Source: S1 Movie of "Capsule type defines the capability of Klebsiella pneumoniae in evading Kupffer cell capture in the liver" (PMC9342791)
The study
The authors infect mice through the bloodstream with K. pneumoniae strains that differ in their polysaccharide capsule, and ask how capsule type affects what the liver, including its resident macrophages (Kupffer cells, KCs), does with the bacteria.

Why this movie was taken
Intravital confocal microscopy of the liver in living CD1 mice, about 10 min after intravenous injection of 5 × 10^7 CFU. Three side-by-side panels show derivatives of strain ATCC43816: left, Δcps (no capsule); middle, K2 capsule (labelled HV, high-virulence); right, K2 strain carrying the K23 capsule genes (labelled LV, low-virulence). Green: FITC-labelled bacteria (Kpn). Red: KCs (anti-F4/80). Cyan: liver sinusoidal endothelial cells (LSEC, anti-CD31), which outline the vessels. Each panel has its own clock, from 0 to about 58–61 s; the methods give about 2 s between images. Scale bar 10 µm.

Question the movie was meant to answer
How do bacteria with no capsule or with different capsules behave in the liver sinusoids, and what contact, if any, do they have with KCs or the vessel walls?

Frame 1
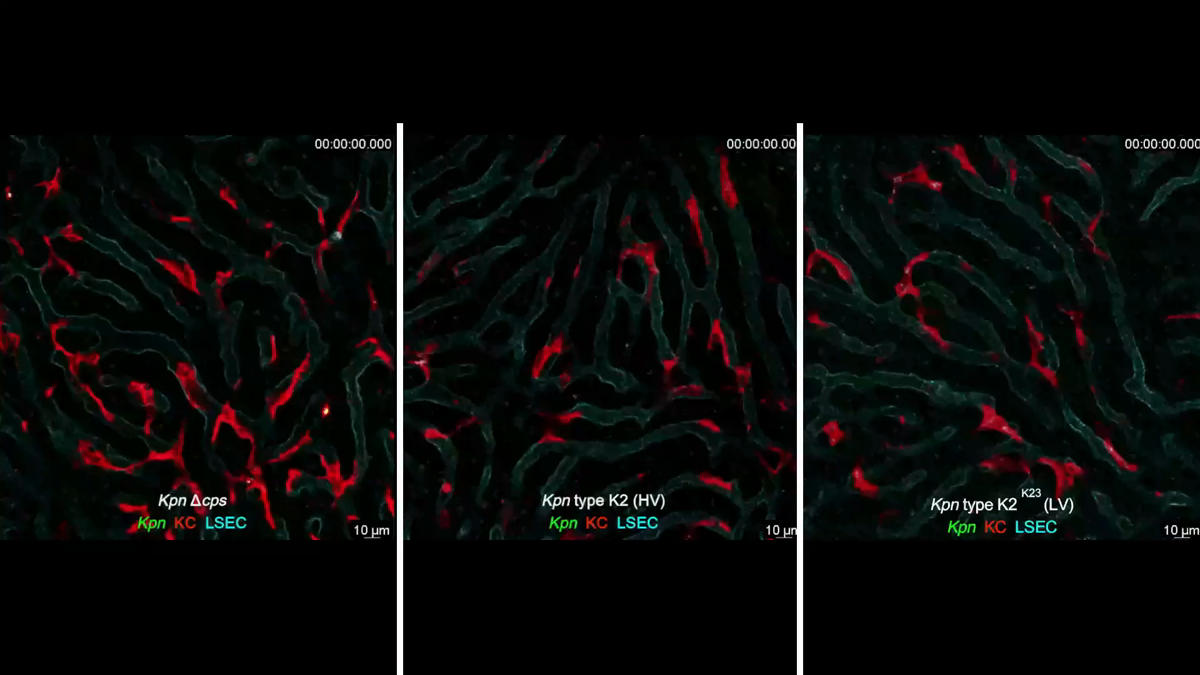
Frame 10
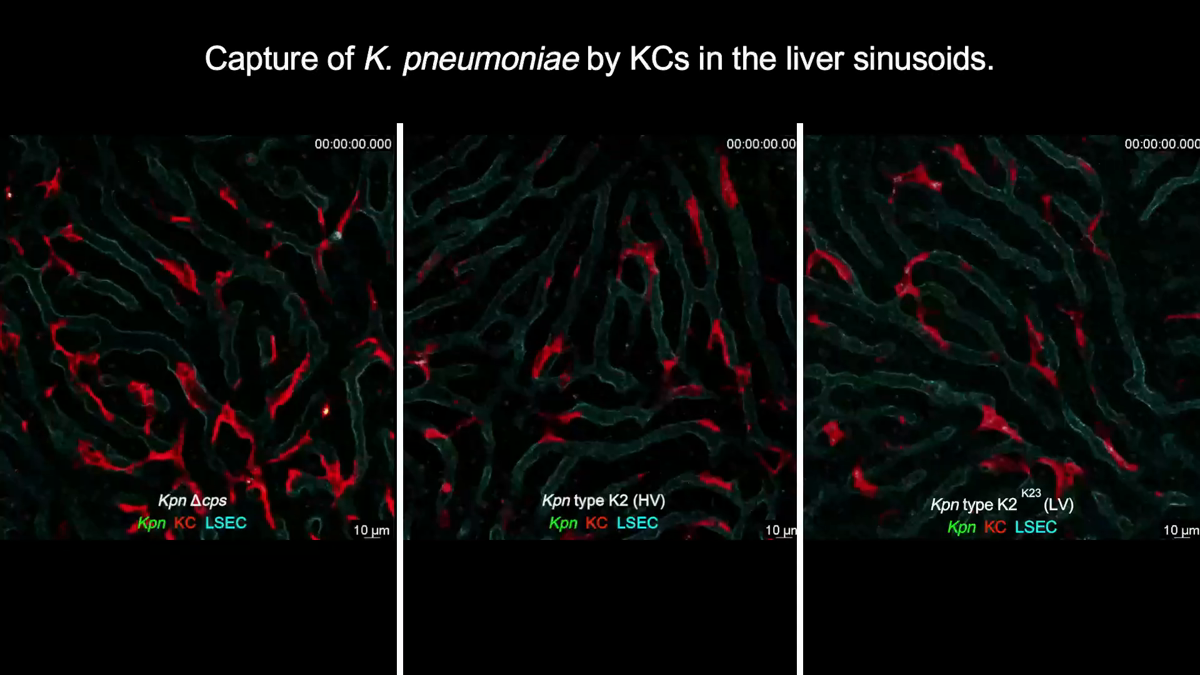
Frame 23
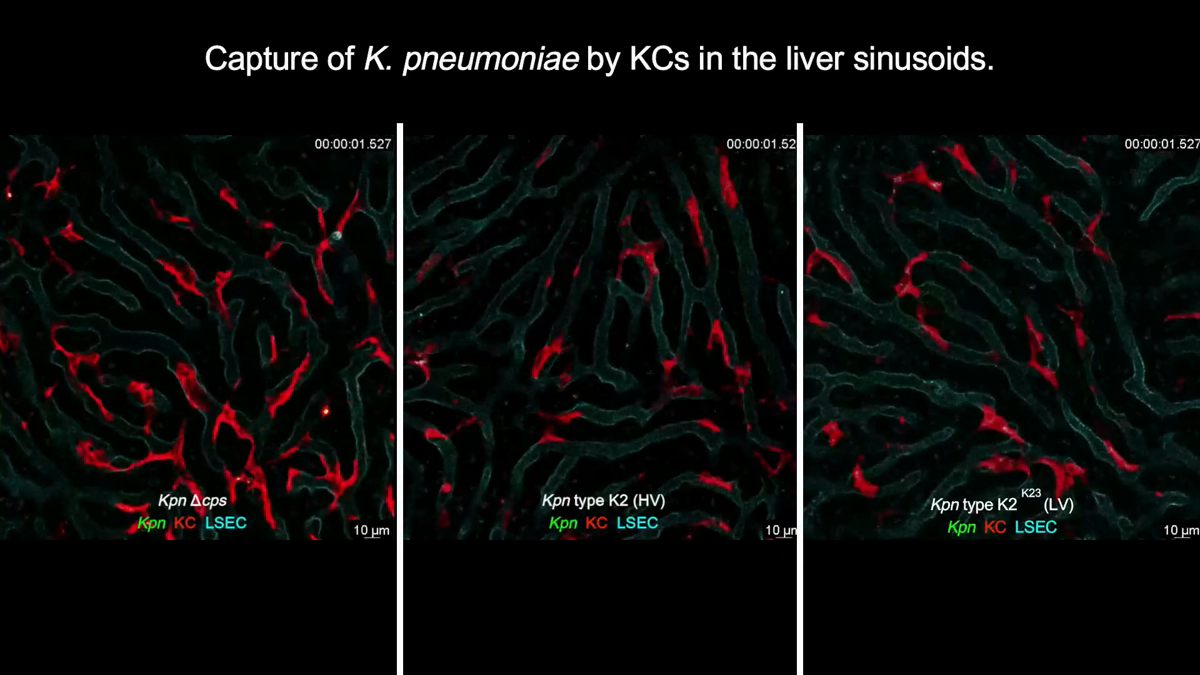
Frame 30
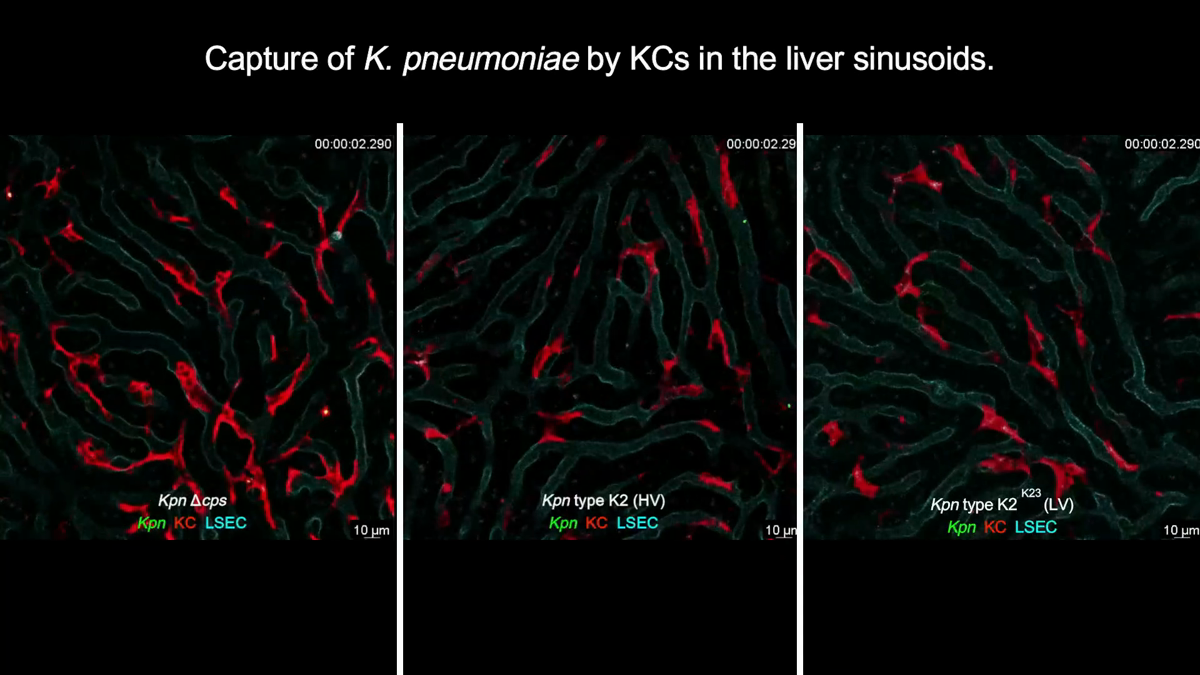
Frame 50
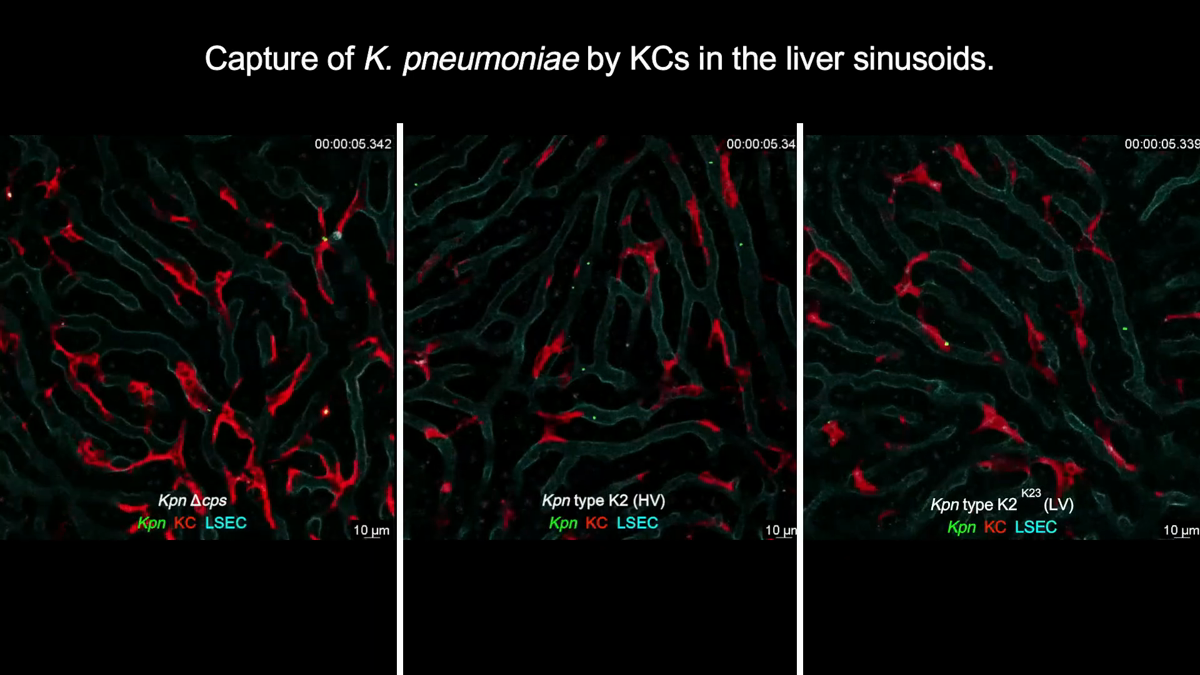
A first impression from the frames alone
Kupffer cells start nearly empty and load within one minute, although imaging is said to begin about 10 min after injection. Seen: at clock zero no liver has clear FITC-labelled bacteria in the lumen or clustered on Kupffer cells. Free bacteria appear at 2-5 s, and bound ones build up to the end in the K23 and Δcps livers. Established: Kupffer cells usually capture bacteria within minutes, so after 10 min of exposure they should already carry many. Inference: clock zero is close to bacterial arrival, or blood reached these fields late. If the first is true, the movie records first-pass capture by unloaded macrophages, not a state 10 min into infection. That changes how the K2 result reads: it would mean failure at first encounter, not a population left after earlier clearance.

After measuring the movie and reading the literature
Liver macrophages start empty, then load with bacteria
In four of four livers where macrophages can catch the bacteria unaided, a movie described as about ten minutes after infection starts with almost none caught and fills over the next minute, suggesting that filming began as the bacteria arrived.

Injection time, file time stamps and a plasma marker are not available, so when filming began is inferred. What is seen is simpler: Kupffer cells (KCs) begin nearly empty and fill.

In 4 of 4 panels with intact KCs, an unvaccinated mouse and a capturable strain (Δcps and K23 in S1, the undepleted panels of S2 and S3), immobile bacteria number 0 or 1 at clock zero and about 6-21 late. A definition with no start-edge bias agrees. Late-occupied sites are at background early. S1 opens with soft images, but S2 and S3 open sharp and equally empty. The detector finds 13-15 immobile bacteria at clock zero in vaccinated S4 and 4 free ones in KC-depleted S3, so it can see bacteria then, and not all recordings start at the same moment.

Free bacteria also begin late, at 5.5-8.0 s in those four panels. No later gap is as long in K23 (0 of 76 windows) or S2 (0 of 132); such gaps are uncommon in S3 (0.029) and Δcps (0.042). K2 starts at 2.6 s, which could be chance (0.083), and K2 never loads, so its start is not established on its own.

The best explanation is that these clips begin as the dose arrives. At a lower dose, the paper's K23 blood counts fall about 100-fold in 2 min, half-clearance is 0.3 min, and KCs carry clusters at 2 min. Loading slows in S2 and S3 with half-times of 22.5 and 11.5 s. Methods say 3-5 min after infection, the legend 10 min. Against this, K23 in S1 does not slow, the Δcps fit is weak, K23 clears slowly at a much higher dose (Fig 3F), and green haze does not mark a bolus consistently. Late perfusion or a second dose is unlikely but not excluded. KC overlap is weak evidence for Δcps here, since the widened KC mask covers 76% of vessel area.

The biology is known. KCs catching S. aureus in the first pass were filmed in the first 30-60 s, and Cryptococcus arriving within seconds was counted. K2 evasion at first encounter is already implied by the paper's 2-5 min blood counts. What remains is a caution for readers: these four panels probably start at arrival, and images are about 0.75 s apart, not 2 s.

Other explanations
1. Truly about 10 min, field perfused late: about 3%. For: matches the legend. Against: four panels would need the same coincidence; at 5e6 CFU K23 is nearly gone from blood by then. Not directly excluded: no plasma dye, no injection mark, and dose differs.

2. Second dose about 10 min after the first: about 2%. For: gives a bolus. Against: KCs should already carry the first dose; not in the Methods passage read.

3. Soft opening images, focus or display scaling hide bacteria: about 3%. For: S1 Δcps and K23 start soft. Against: late-occupied sites at background; S2/S3 -DT start sharp and empty; detector finds bacteria at clock 0 in S4 vaccinated and S3 +DT.

4. Earlier-bound bacteria lost FITC and only new ones show: about 1-2%. For: FITC is lost in acid phagosomes (Fig 5H). Against: S2 -DT bound spots stay about 20-25 to 110 s; green spots remain on KCs at 10 min in Fig 5H; does not explain missing free bacteria.

5. Bound bacteria outside the focal plane: below 1%. Against: would have to come into focus one by one; does not explain missing free bacteria. No z-stack, so untested.

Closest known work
Nearest: PMC4389265 (passages opened): recording started one minute before S. aureus injection; the first 30-60 s show KCs catching bacteria "in the first pass". Same event; organism differs, and timing is stated.

PMC6783440 (passages opened): Cryptococcus reaches the liver within seconds, stops suddenly, mostly associated with KCs; captured and free cells counted over time. Same measurement, different microbe.

PMC12705745 (passages opened): cites the same imaging method; images 10-15 min post infection, yet text says pneumococci tether "upon entering the vasculatures".

PMC11900858 (passages opened): swift, firm capture by KCs, no liver timing.

PMC8908791 (cited there as the imaging method): could not be opened.

Left as new: only the timing mismatch in this movie set, and loading curves for Δcps and K23.

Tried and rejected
Phase-correlation registration locked on overlay text (zero shift); redone with text masked, shifts 0-2 px. Green haze as a bolus marker rises slightly in K2 and K23 but not in S2 -DT or Δcps, so it does not support arrival and was not used. Saturating fits for K2, naive K2 and Δcps are unreliable; K23 in S1 does not plateau. Poisson test replaced by empty-window comparison, which weakened Δcps and S3 -DT and made K2 non-significant. KC overlap is weak evidence for Δcps because the widened mask covers most vessel area. Back-extrapolated preloads (about 100-160) assume a constant rate and are not used as proof. Scale bar was not resolved well enough to compare Fig 5F counts with movie counts.

